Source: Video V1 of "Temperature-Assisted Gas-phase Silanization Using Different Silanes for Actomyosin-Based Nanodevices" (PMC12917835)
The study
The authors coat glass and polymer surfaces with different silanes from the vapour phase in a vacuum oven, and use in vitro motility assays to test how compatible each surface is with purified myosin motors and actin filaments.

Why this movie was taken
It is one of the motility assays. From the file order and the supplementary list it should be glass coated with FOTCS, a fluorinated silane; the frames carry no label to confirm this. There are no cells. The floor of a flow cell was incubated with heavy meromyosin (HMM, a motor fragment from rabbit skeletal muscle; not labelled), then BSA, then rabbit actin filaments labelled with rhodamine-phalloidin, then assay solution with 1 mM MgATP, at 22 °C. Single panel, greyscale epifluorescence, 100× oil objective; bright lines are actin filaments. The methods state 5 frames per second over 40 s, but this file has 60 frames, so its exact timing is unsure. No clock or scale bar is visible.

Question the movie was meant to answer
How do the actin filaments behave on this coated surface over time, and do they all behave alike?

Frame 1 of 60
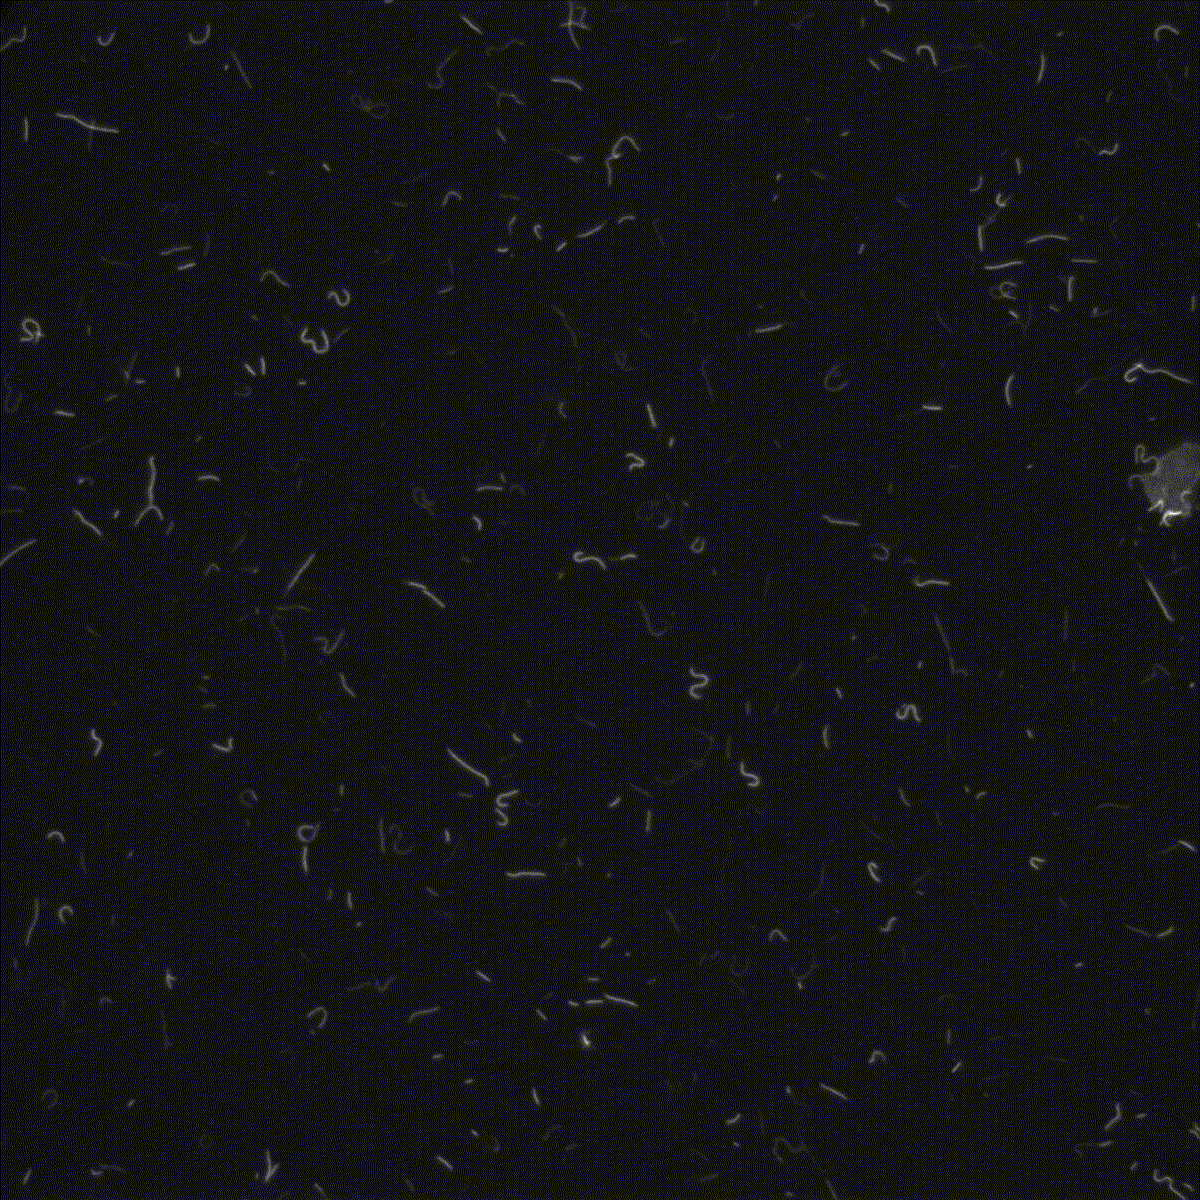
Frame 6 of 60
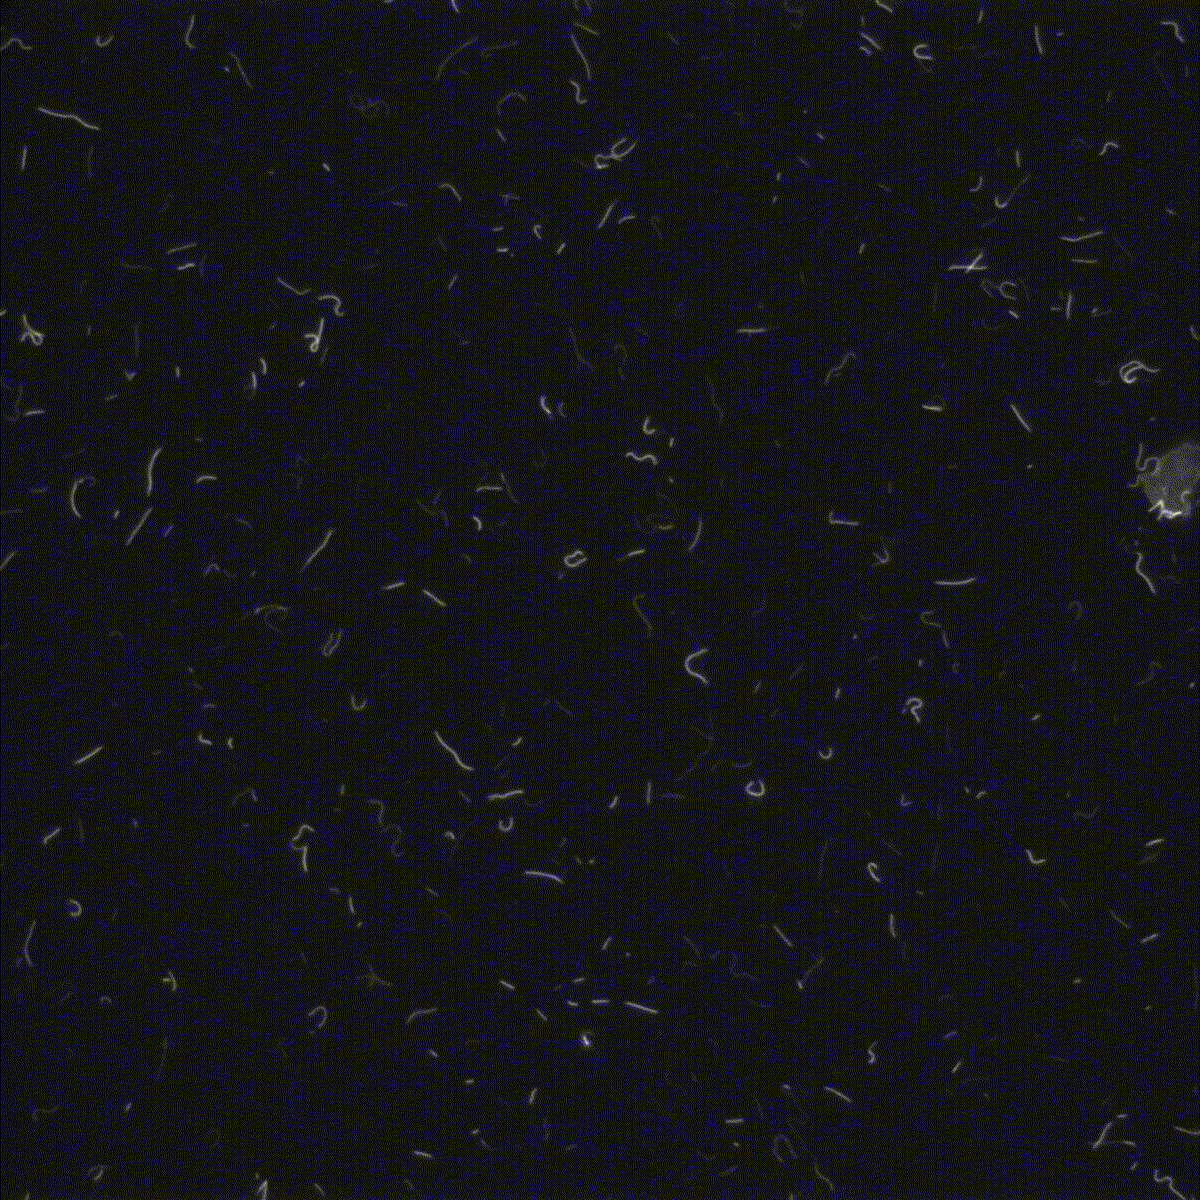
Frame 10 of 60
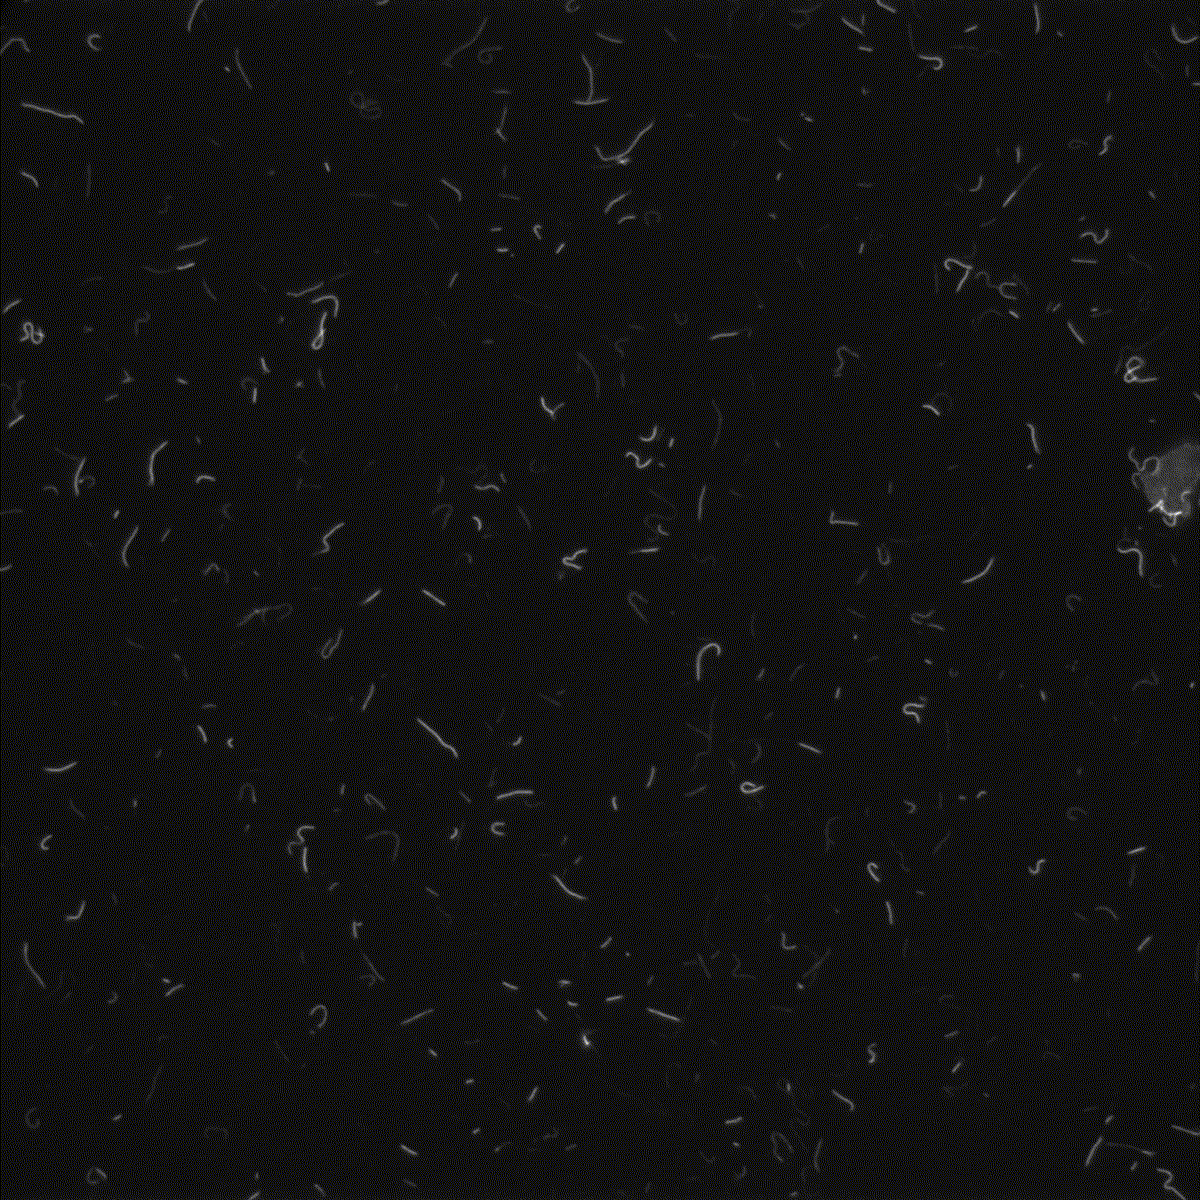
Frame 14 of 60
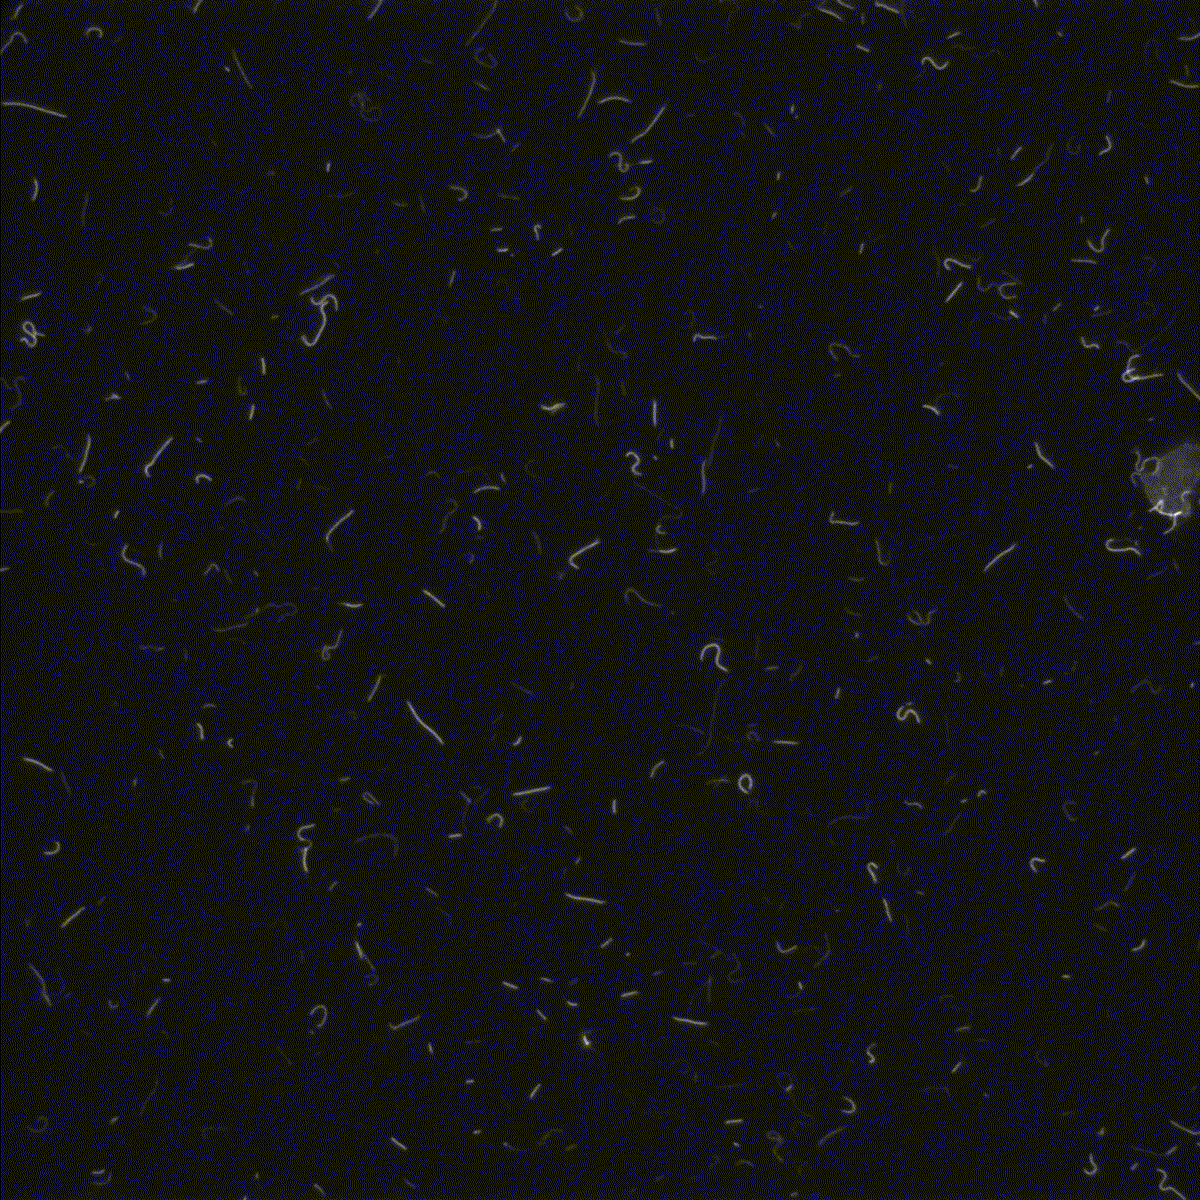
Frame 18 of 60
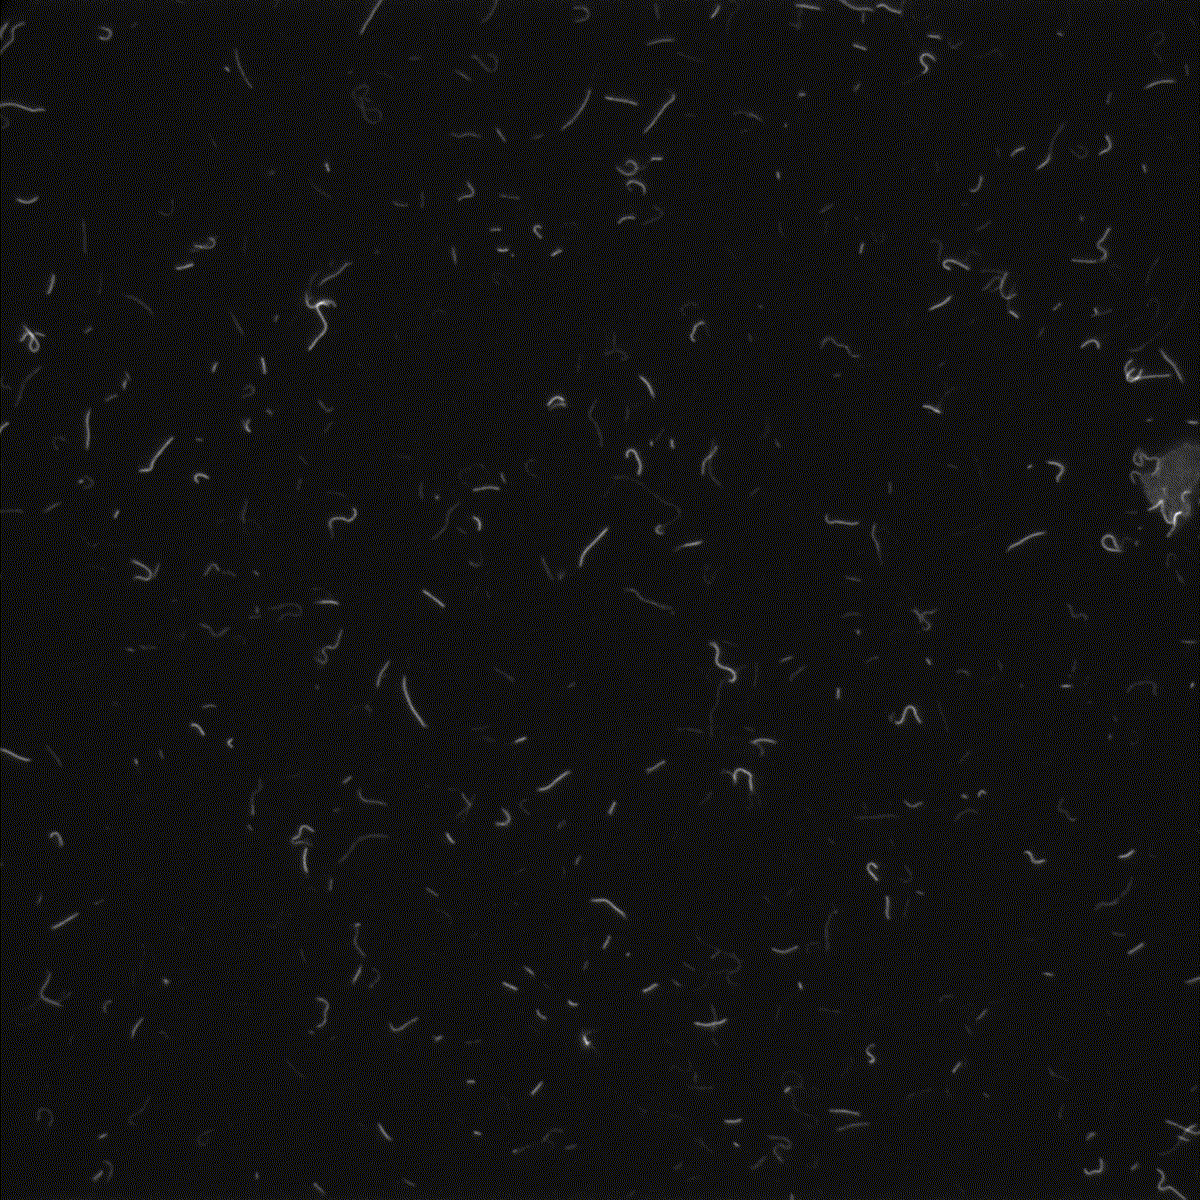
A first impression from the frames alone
A plainly sliding filament never leaves its own patch. This filament passes through S, C, hook, horizontal hook, loop, arch and tangle. Its centre nevertheless seems to remain within roughly one body length of its starting place for all 60 frames. The notes use it as the clearest case of free path-following, yet other long sliders cross several lengths. Steady sliding with almost no net travel suggests repeated turning within a local trap, a hold that lets the body slide around it, or an unusually curved chance path. Identity is uncertain in the final tangle.

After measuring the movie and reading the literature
A sliding filament circles inside its own patch
One actin filament out of 31 long moving ones slid forward about three to four times its own length yet stayed in its own patch without being fixed at any one point; four others equally confined were held at a point, and why this one stayed is not shown.

Two cautions first. The test for a sticky point under this filament was negative once the search for the point was allowed for (0.68). And the free-path model that rejects this filament also fails for 15 of 31 comparable tracks. The behaviour is therefore seen; its cause is not.

A long, bright filament slides through the movie without leaving its patch. In frames 1-55 it is one isolated object of steady brightness on a steady stage. Its front travelled about 210-240 pixels, some 3-4 filament lengths, while its centre ended 9.5 pixels from the start and never strayed more than 33, about half a length. From frame 56 another filament joins it, so the last tangle cannot be assigned.

The confinement comes from turning. The front turned through about two net clockwise circles, with reversals, and the tail stayed within a few pixels of the front's earlier path.

Chance wandering is hard to judge. Simulated paths with the persistence estimated from short moving filaments were never as compact in 20,000 trials, and far more crooked ones about once in a thousand. But the model is too simple for this mixed field, and the filament was chosen for being striking.

Pinning is easier to judge. Of 31 long movers, five were strongly confined. Four had a point covered in 93-100% of frames; the target did not. Its best-covered point was occupied in 27 of 55 frames, or 0.67 by the looser measure, where three free runners gave 0.26-0.38. Other travelling filaments gave 0.42-0.67, so this is a graded scale, not a separate class. One neighbour was held, moved on, then coiled about a fixed point for its last 36 frames.

The best account, about even odds, is loose and intermittent catching on local sticky spots. Unheld wandering or a filament with its own curvature remain possible. Across 79 tracks there is no clear handedness, with a lean the opposite way, and published skeletal myosin paths are on average nearly straight.

In other movies, a held but moving tangle was seen by eye in one of four; unpinned looping was found in none, with little power. The paper says in general that filaments get stuck at poorly coated spots and draws it in Figure 4n, but Figure 5 reports example tracks, speeds and motile fractions. Spiralling of pinned filaments is established. What remains is one filament confined without a constant pin: a modest variant of a known behaviour.

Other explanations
1. Unheld front-steered path, by chance or in a region of tight turning (about 30%). For: tail follows front, no point always covered, sticky-point test negative, and the filament was picked as striking. Against: 0 of 20,000 simulations at 57 px and about 0.001 at 15 px, but that model fails for 15 of 31 tracks anyway, so this is weak evidence against.
2. Filament-specific curvature, e.g. bent, damaged or supertwisted (about 15%). For: about two net clockwise turns. Against: heading reverses in places; 79 tracks lean the other way if at all, -50 degrees per 100 px, interval -102 to +2; published skeletal myosin II mean curvature is near zero, though its spread is 8.8 degrees per micrometre. Population data cannot exclude one odd filament.
3. Permanent end pin with spiralling (about 3%). Against: both ends travel 220-240 px; coverage 27/55.
4. Different filaments in turn, drift or tracking error (about 2%). Against: one isolated object of steady brightness to frame 55; small drift.

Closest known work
Nearest opened: PMC12056559 (passages). It states that surface defects or inactive motors can pin gliding filaments and that pinned ones spiral, swirl or beat, citing Bourdieu 1995 and Winkelmann 1995. Same: confined sliding of a flexible actin filament. Different: a constant end pin; here both ends travel and no point is always covered. Left as new: one filament confined without a constant pin, cause unknown.
PMC12867714 (passages): myosin XI drives clockwise curved paths, 18 +/- 6.3 degrees per micrometre; rabbit skeletal myosin II 0.47 +/- 8.8. Same: curved paths. Different: motor and population-wide bias.
PMC6494787 (passages): dead HMM heads and motile fraction; no such loops in the passages read.
PMC8866476 (title and opening only): path persistence of microtubules.
PMC1282154 (Winkelmann 1995): tried, not in the open collection. Bourdieu 1995 not read.

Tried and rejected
Area-based sliding speed failed on a still filament; end displacement replaced it but still reads about 1-2 px per frame on still ones. Permanent pin: rejected. Different filaments in turn: rejected for frames 1-55 only. Population chirality: interval includes zero and leans the other way. Sticky point: not significant after search. Uniform free-path model: rejects the target but also 15 of 31 tracks, so it cannot single the target out. Not run: simulation with mixed path stiffness or traps; tracing both ends by hand in all long filaments. Timing and pixel size are not stated for this file, so no physical speed is claimed.

